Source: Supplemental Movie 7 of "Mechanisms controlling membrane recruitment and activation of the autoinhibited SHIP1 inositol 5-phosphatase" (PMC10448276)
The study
The authors use single-molecule TIRF microscopy, on artificial lipid bilayers and in living cells, to ask what controls SHIP1 recruitment to membranes and its activity. SHIP1 converts the lipid PI(3,4,5)P3 to PI(3,4)P2.

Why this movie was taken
It tests in living cells a central SHIP1 fragment, PH-PP-C2 (phosphatase domain flanked by two proposed lipid-binding domains). The cells are differentiated human PLB-985 neutrophil-like cells on fibronectin-coated glass. The fragment carries mEos3.2; a 405 nm pulse converts a fraction of it from green to red so that single molecules can be resolved. TIRF lights only a thin layer near the glass. Left: no fMLF; right: with 10 nM fMLF, a chemoattractant known to raise PI(3,4,5)P3 and PI(3,4)P2. Greyscale. Stated acquisition interval 22 ms; printed clock 0.00 to 7.96 s (the file's frame spacing may differ). Scale bar 2 µm.

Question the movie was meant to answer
How does this SHIP1 fragment behave at the plasma membrane, and does its behaviour differ with and without fMLF?

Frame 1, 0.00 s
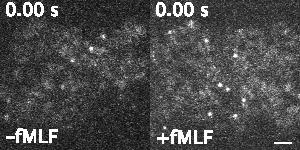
These neutrophil-like cells rest on fibronectin, with their lower plasma membrane in the TIRF layer. From other work, fMLF binds a Gi-coupled receptor whose Gβγ subunits activate PI3Kγ, which makes PI(3,4,5)P3. SHIP1 removes that lipid's 5-phosphate to leave PI(3,4)P2, reshaping the signals that guide actin and polarity. To act, the phosphatase must reach the membrane from the cytosol. The fragment here keeps the catalytic domain and its proposed lipid-binding PH and C2 neighbours but lacks the SH2 domain and C-terminal tail, which can dock on phosphorylated receptors and adaptors. The experiment therefore asks whether the core alone can hold on to the membrane, and whether raising its candidate lipids helps.

At this moment, most of the photoconverted fragment in both cells appears as a diffuse haze, probably cytosolic molecules moving too fast to be resolved in one exposure. A few compact, diffraction-limited spots, roughly three or four clear ones without fMLF and about ten with it, are candidate single molecules slowed at the membrane. The higher count with fMLF cannot yet be credited to lipid binding, because expression, photoconversion and cell contact area could also differ. How long the spots last will distinguish stable binding from brief encounters.

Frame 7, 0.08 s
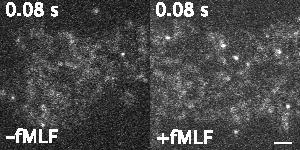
The core fragment touches the plasma membrane mostly in very brief encounters, and the bound molecules turn over almost completely within 0.08 s. With fMLF, several spots from the first frame, including a close central pair, are gone by the next 0.02 s time point, and new ones appear elsewhere. Without fMLF, the brightest spot lasts to 0.04 s and is missing by 0.06 s. One spot in the fMLF cell remains throughout, shifting only a few tenths of a micrometre, so a longer-held molecule is possible.

The losses are probably mainly unbinding or escape into fast motion. Bleaching or blinking could remove individual spots, but the diffuse pool does not fade and new spots keep appearing. Such short visits would fit weak contacts by the core.

The spot count in the fMLF cell fell to about two or three at 0.04 s and has risen to five or six now, so the opening difference was partly momentary fluctuation, and this interval shows no clear fMLF effect on dwell time.

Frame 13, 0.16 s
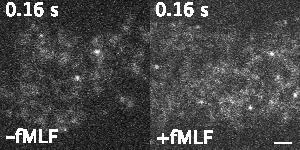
The core fragment keeps making short membrane visits in both cells, but a minority now last several exposures. With fMLF, one molecule near the lower part of the cell and another at the field's edge appear by 0.10 s and can be followed to 0.16 s, each drifting only about 0.3-0.4 µm. Two others present at 0.08 s remain to 0.12 s and are gone by 0.14 s. Such limited travel is too slow for a free cytosolic protein, which would cross this distance within a fraction of one exposure, so these molecules are probably bound at the membrane. It is about what a protein riding on membrane lipid would cover, so no slow protein partner is needed.

Without fMLF, candidate visits last about one to three time points: one spans 0.10-0.12 s, and two present at 0.14 s remain now. That side's spot count rises to about six at 0.14 s, at least matching the fMLF cell, then falls to two. Binding therefore does not require added fMLF. The longest visits are in the fMLF cell, but too few to show longer dwell.

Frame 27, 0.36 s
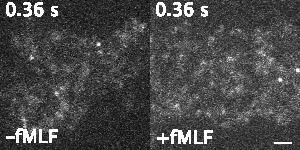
The core fragment keeps sampling the membrane, and a small class of visits now lasts about 0.1 s with almost no lateral motion. With fMLF, one molecule toward the side of the cell stays within roughly 0.1 µm at every time point from 0.26 to 0.36 s, and another near the lower cell border persists from 0.24 to 0.32 s. A lipid-bound protein diffusing freely would usually wander some 0.4 µm in that time, so the first is probably held by a protein partner, a small membrane domain or the surface beneath the cell; the second could be slow diffusion. Because the first stays lit for so many exposures, a converted mEos3.2 can outlast most visits seen here, which supports release rather than bleaching as the usual ending.

Most encounters remain brief: the fMLF cell shows about eight spots at 0.20 s, and most are gone by 0.24 s. Without fMLF, one molecule stays nearly still from 0.24 to 0.28 s and is missing by 0.32 s, so slow visits occur there too. The longest visits again fall in the fMLF cell, but a few events cannot establish an effect.

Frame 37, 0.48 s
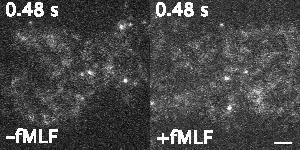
The core fragment now makes visits of about 0.1 s just as clearly without fMLF. In that cell, one molecule near the upper border stays in place from 0.38 to 0.46 s, two others hold from 0.38 to 0.42 s, and another remains fixed from 0.44 s to now. With fMLF, the molecule at the cell's side has been in view at every time point since 0.26 s; it keeps its position to 0.46 s and is gone by 0.48 s, a visit of 0.2 s. A newer one lower in that cell drifts only about 0.2 µm from 0.44 s.

A protein freely diffusing on lipid at about 0.5 µm²/s, plausible from other work, would typically move roughly 0.6 µm in 0.2 s, so the molecule at the cell's side is restrained. The 0.04-0.1 s visits are too short to tell restraint from slow diffusion, since the nearly still molecules are also the easiest to follow. Both cells briefly show about ten spots at 0.42 s and only two to five at 0.44 s, so most visits remain fleeting. Visits of similar length in both cells weaken any case that fMLF prolongs them.

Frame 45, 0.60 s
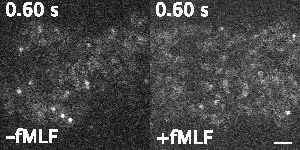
The core fragment still makes mostly fleeting contacts, but each cell keeps at least one molecule through this renewal. Without fMLF, one near the cell's middle stays within about 0.25 µm from 0.50 to 0.58 s, then is lost. With fMLF, one at the upper border is visible from 0.48 to 0.60 s but moves about 0.5 µm, so it could be simply diffusing on lipid; another at the field's edge holds until 0.56 s. Bound molecules may therefore include both mobile and restrained forms.

The fMLF cell drops from about seven or eight spots at 0.52 s to one to three by 0.54 s, while the cell without fMLF now shows about eight, against four or five. Adhesion to fibronectin might sustain enough basal PI3K lipid for these visits, or they may rely on other lipids or proteins. No clear fMLF effect is visible.

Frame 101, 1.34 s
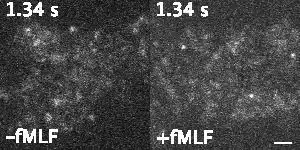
The core fragment keeps exchanging between the cytosol and the plasma membrane, and most bound molecules are gone within a few hundredths of a second, but each cell has a few visits of about 0.15 s. Without fMLF, one near the lower border holds its place from 0.88 to 1.04 s; with fMLF, one toward the upper side shifts only about 0.2 µm over the same time. Restrained or slowly diffusing molecules therefore occur in both.

Without fMLF, the cell shows about nine clear spots at 0.84 s and only two or so at 1.08 and 1.22 s; with fMLF, the count varies between about two and seven. Independent, random binding by a few visible molecules could produce such swings, without a coordinated lipid pulse.

The two diffuse pools now part: without fMLF it holds steady, but in the fMLF cell it has lost about a quarter, probably because converted protein is bleaching or leaving the TIRF layer. Fewer visible molecules can bind there, so falling counts would not by themselves mean weaker binding. Single visits are scattered across both contact areas. The one lasting feature is a faint, broader patch near the side of the fMLF cell, perhaps a small internal compartment or a local membrane accumulation; it is too small to be a polarised lipid-rich front.

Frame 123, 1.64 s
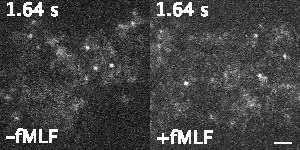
The core fragment still turns over within tens of milliseconds in both cells, but one visit without fMLF is clearly longer. A molecule at that cell's upper border is in view, with a few dim moments, from 1.24 to about 1.50 s, wandering only about 0.3 µm, and is missing by 1.54 s. Its near-continuous presence makes a single tethered or confined molecule likelier than chance second arrivals, though slow diffusion on lipid remains possible. With fMLF, comparable visits are shorter: two molecules each last about 0.12 s, from 1.42 and 1.46 s.

Most other molecules are seen once or twice. Without fMLF, roughly eight to ten spots at 1.40 s fall to two or three at 1.44 s; with fMLF, about seven at 1.48 s fall to one or two at 1.54 s. Because the two cells peak at different moments and both recover to about four to six by now, independent binding and release still explains the swings. The interval gives no sign that fMLF strengthens or prolongs binding.

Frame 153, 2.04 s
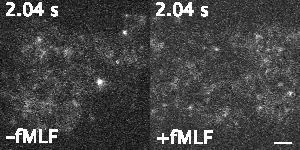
The core fragment keeps releasing the membrane quickly, with a minority of visits reaching 0.1-0.16 s. With fMLF, one molecule shifts only about 0.25 µm from 1.60 to 1.76 s, another about 0.3 µm from 1.66 to 1.78 s, and a third, lower and toward the far side, about 0.55 µm from 1.78 to 1.92 s. Without fMLF, mid-cell molecules span at least 1.64-1.70 s, and one near the lower border lasts from 1.78 to 1.88 s. These molecules move at speeds lipid diffusion allows, so none requires a tether.

The especially bright spot at the margin of the cell without fMLF is in view from 2.00 s to now. It could be two overlapping molecules, but single spots reach similar brightness, and it is too isolated to call a cluster.

Both cells mostly show two to five clear spots, while the diffuse pool of the fMLF cell has fallen to about 60% of its starting level. The rather longer list of visits with fMLF is too small to indicate longer binding.

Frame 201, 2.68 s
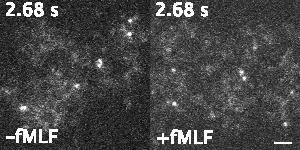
The core fragment gives its clearest sign yet of a restrained state: with fMLF, one spot toward the side of the cell stays within about 0.1 µm throughout 2.30-2.64 s and is missing by 2.68 s. Free diffusion on lipid at the assumed rate would typically carry it about 0.8 µm in that time. It also lies within about 0.1 µm of the molecule held from 0.26 to 0.46 s. Either one immobile molecule has gone dark and come back, as mEos3.2 can do over seconds [PMC7536177], or the fragment has docked twice on one fixed structure. Blinking is the simpler explanation, and a molecule stuck to the glass under the cell would look the same, so this site says little about lipid binding. It does show that a converted molecule can stay lit through 18 consecutive time points, so most of the shorter visits probably end by release rather than bleaching.

Nearly all other molecules in both cells turn over between sightings about 0.1 s apart. Without fMLF, spots rise to about eight at 2.24 s while the fMLF cell has one or two; by now both show about five to seven. Close pairs now appear in each cell, but may be chance neighbours rather than clusters. One long visit at a reused site cannot establish an fMLF effect.

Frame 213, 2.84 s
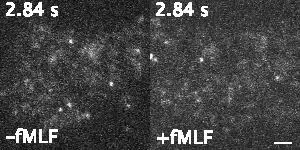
The core fragment makes visits of 0.1 s or more in both cells at once here, and the stillest example is without fMLF. One molecule near that cell's upper edge stays within about 0.2 µm through every sighting from 2.68 to 2.80 s and is gone by 2.84 s. Its neighbour keeps its place only to 2.72 s. Free diffusion at the assumed rate would typically carry a molecule about 0.5 µm in 0.12 s, so a slow partner or confined domain is likelier than lipid contact alone. Each loss could be release or bleaching.

With fMLF, a central molecule wanders about 0.35 µm from 2.70 to 2.80 s, as slow lipid diffusion would allow; a lower one barely moves from 2.70 to 2.76 s. Without fMLF, a molecule drifts about 0.4 µm from 2.76 to 2.84 s on a faint strand beyond the main contact area, so the fragment probably also binds the membrane of thin projections that hold little cytosol.

These comparable visits again give no sign that fMLF prolongs binding. The almost complete turnover noted earlier between sparser sightings fits visits of 0.1 s or less.

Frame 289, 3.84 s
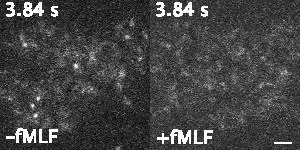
The core fragment keeps replacing its bound molecules between sightings 0.16-0.18 s apart, and even apparent matches prove to be separate visits. With fMLF, spots about 0.35 µm apart toward the far side of the cell at 3.52 and 3.68 s look like one slow molecule, but none is there at 3.56, 3.60 or 3.64 s; a new arrival, or a blink, closes the gap. Visits that can be followed without a break last up to about 0.16 s: without fMLF, one drifts about 0.7 µm from 3.14 to 3.30 s, as free lipid diffusion would allow; with fMLF, one near the far border moves only about 0.2 µm from 3.60 to 3.72 s.

With fMLF, most clear spots at 3.52 and 3.68 s lie on one side of the cell, hinting at a locally favourable membrane. However, five or so fall to essentially none now, so a sustained lipid-rich front is unsupported. The diffuse pool there remains, but at about half its starting level, so fewer visible molecules can bind. Without fMLF, the pool is unchanged and several molecules are bound now, three within about 2 µm near the lower border, possibly by chance. fMLF still shows no lasting gain in binding.

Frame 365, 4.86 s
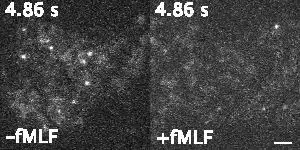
The core fragment mostly fails to hold the membrane across the 0.16-0.18 s between sightings. If visits end at random, such low survival fits a mean visible visit of a few tens of milliseconds. Without fMLF, the three neighbours near the lower border are gone by 4.02 s with none nearby, which supports chance proximity rather than a lasting cluster. Two exceptions there last about 0.16 s with little movement: one on the faint strand beyond the main contact area, 3.90-4.06 s, and one at the side of the cell, 4.06-4.22 s.

With fMLF, a molecule toward the cell's far side is lost soon after 4.02 s, and another sits within about 0.4 µm of the same place from 4.30 to 4.50 s. The gap makes separate arrivals, or one molecule that blinked, likelier than continuous binding.

That cell mostly shows one to three bound molecules, against three to eight without fMLF, although it briefly reaches about five at 4.18 s. Its diffuse pool has meanwhile dropped to roughly half, whereas the other is steady. The fall in bound molecules therefore matches the shrinking supply of visible protein, through bleaching or loss from the TIRF layer, and cannot be assigned to fMLF in either direction.

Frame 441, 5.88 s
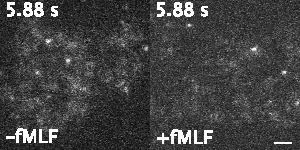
The core fragment lets go of the membrane quickly in most visits, but a few molecules stay about 0.15 s with little movement. Without fMLF, two hold within roughly 0.15 µm, at 5.36-5.50 s near the middle of the cell and at 5.58-5.74 s near its side; with fMLF, one near the lower border shifts about 0.4 µm from 5.10 to 5.26 s. No clear molecule can be matched across two successive 0.16-0.18 s sightings, so most visits still look like weak, fast-releasing contacts, and the slow minority occurs in both cells.

Without fMLF, an isolated molecule at 5.20-5.24 s lies beyond the main edge of the diffuse pool, on a faint strand where molecules have also landed earlier, for instance at 2.76-2.84 and 3.90-4.06 s. Open glass alongside shows almost none, so the fragment is probably binding the membrane of a thin projection that holds little cytosol rather than sticking to the glass.

The gap between cells narrows for now: without fMLF, bound molecules fall from about eight to four, while the fMLF cell rises from one to three to about four. The fMLF cell's pool is still falling, to about 40% of its start, so this fits chance fluctuation better than a delayed fMLF response.

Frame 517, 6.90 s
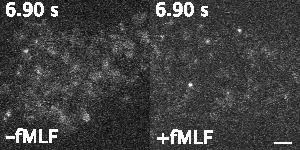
The core fragment shows long, nearly still visits in both cells at the same time, against the usual fast turnover. With fMLF, a bright spot toward the side of the cell is in view from 6.44 to 6.74 s; it lies within about 0.1 µm of the place already held at 0.26-0.46 and 2.30-2.64 s. Such exact returns point to one fixed molecule that blinks, or one fixed docking structure, rather than to a general binding mode. Without fMLF, one in the lower part of the cell stays within about 0.2 µm from 6.52 to 6.82 s. At the assumed rate, free diffusion on lipid would typically carry a molecule nearly 0.8 µm, so both are probably held. Both are missing by 6.90 s, through release, blinking or bleaching.

Most other molecules are gone within a few time points. The fMLF cell shows about five or six at 6.38 s, when the other has almost none; by 6.72 s the cell without fMLF shows about five or six, against two. This alternation fits independent binding by few molecules, and fMLF gives no sustained advantage, although its visible pool is now only a little over a third of its start.

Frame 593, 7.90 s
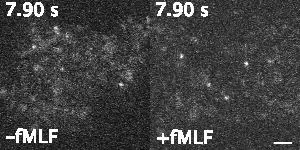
The core fragment ends the movie as it began, touching the plasma membrane in both cells and mostly letting go soon after. Long, still visits continue in both. Without fMLF, one near the middle of the cell lasts from 7.10 to about 7.28 s, and one at the upper border stays within about 0.1 µm from 7.42 to 7.62 s. With fMLF, one toward the far side lasts from 7.26 to 7.48 s, and the fixed site toward the side of the cell lights up a fourth time, from 7.50 to 7.66 s. Holding is therefore rare but not special to fMLF, and in the fMLF cell much of it comes from that one place.

With fMLF, about six bound molecules at 7.06 s fall to one or two by 7.40-7.74 s and return to four, while the other cell mostly keeps three to eight. The fMLF cell's diffuse pool has fallen to about a third of its start and the other is unchanged, so its lower average probably reflects less visible protein.

Overall, the core appears insufficient for sustained membrane binding, and added fMLF does not visibly strengthen it. Durable recruitment may need the missing SH2 domain or tail, but this movie does not test that, and one cell per condition cannot exclude a modest effect.

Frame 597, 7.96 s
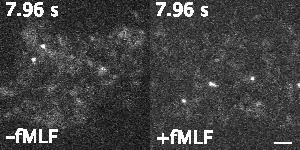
The core fragment makes visits of about 0.04-0.06 s here, and the better-followed ones are with fMLF. In that cell, a central molecule is present at every time point from 7.90 to 7.96 s, moving about 0.4 µm. It is elongated at the end, perhaps from movement during the exposure or a close neighbour. A lower molecule stays within about 0.15 µm from 7.92 to 7.96 s, and others span pairs of time points. At the assumed rate, lipid diffusion would give about 0.3-0.35 µm over these times, so none requires a tether.

Without fMLF, one molecule near the upper border keeps its place from 7.90 to 7.92 s, perhaps blurring by 7.94 s, and two bright ones appear only at 7.96 s, so arrivals continue.

The fMLF cell has about four to six bound molecules against roughly two to four, but similar gaps have reversed before. This favours weak, mobile membrane contact and leaves no established fMLF effect.

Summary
SHIP1 must reach the plasma membrane to convert PI(3,4,5)P3 into PI(3,4)P2. Here its PH-PP-C2 core exchanges rapidly between a diffuse, probably cytosolic pool and the membrane. In both cells about 58% of bright bound molecules are still there at the next time point, 29-31% after two and 9-15% after four, so most visits last a few hundredths of a second. Counts swing independently in the two cells, as random binding by few molecules would produce.

A minority stay 0.15-0.3 s, with fMLF (2.30-2.64 s) and without it (1.24-1.50 s; 6.52-6.82 s). In the fMLF cell the longest stays share one fixed site, lit at 0.26-0.46, 2.30-2.64, 6.44-6.74 and 7.50-7.66 s.

Over the movie the fMLF cell's diffuse pool falls to about a third and its bound count from about nine to three; the other cell stays near six, with a steady pool. The count therefore follows the supply of visible protein.

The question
The fragment touches the membrane briefly, and fMLF does not visibly strengthen or prolong this. The movie answers the first part clearly and the comparison partly. Consecutive time points (0.00-0.16, 2.68-2.84, 7.90-7.96 s) show the short visits best. Bleaching alone is unlikely to end them, since the fixed site stays lit for up to 18 time points. In the companion movies, sensors for PI(3,4,5)P3 and PS carrying the same tag in the same cell type last clearly longer: 71-75% remain after about 0.1 s. The fMLF cell's early lead fits its somewhat larger contact and brighter pool, and its later deficit fits the fading pool. This argues against a large, sustained fMLF effect; one cell per condition and no lipid readout leave a modest one possible. In later work, this core also bound artificial membranes for only about 0.08 s, and tethering SHIP1 to phosphotyrosine peptides lengthened its stay [PMC12657763]; this movie does not test that.

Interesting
1. One site in the fMLF cell lights up four times within about 0.1 µm. It may be a single immobile, blinking mEos3.2, which blinks over seconds [PMC7536177], or a fixed docking structure. Confidence is high for the recurrence, low for its cause. Compare mEos3.2 alone, fixed cells and a non-blinking dye. Other still molecules, in both cells, suggest that rare restraint also occurs elsewhere.

2. Visits occur without added fMLF throughout. Adhesion may maintain basal PI3K lipids, or the core may use other lipids or proteins. Confidence is high for the visits, low for the cause. Inhibit PI3K, vary the adhesive surface and co-image lipid sensors.

3. Without fMLF, molecules repeatedly land on a faint strand beyond the main diffuse pool (2.76-2.84, 3.90-4.06, 5.20-5.24 s), while open glass beside it stays nearly empty. The core probably reaches thin projections containing little cytosol. Confidence is moderate. Co-image a membrane marker.

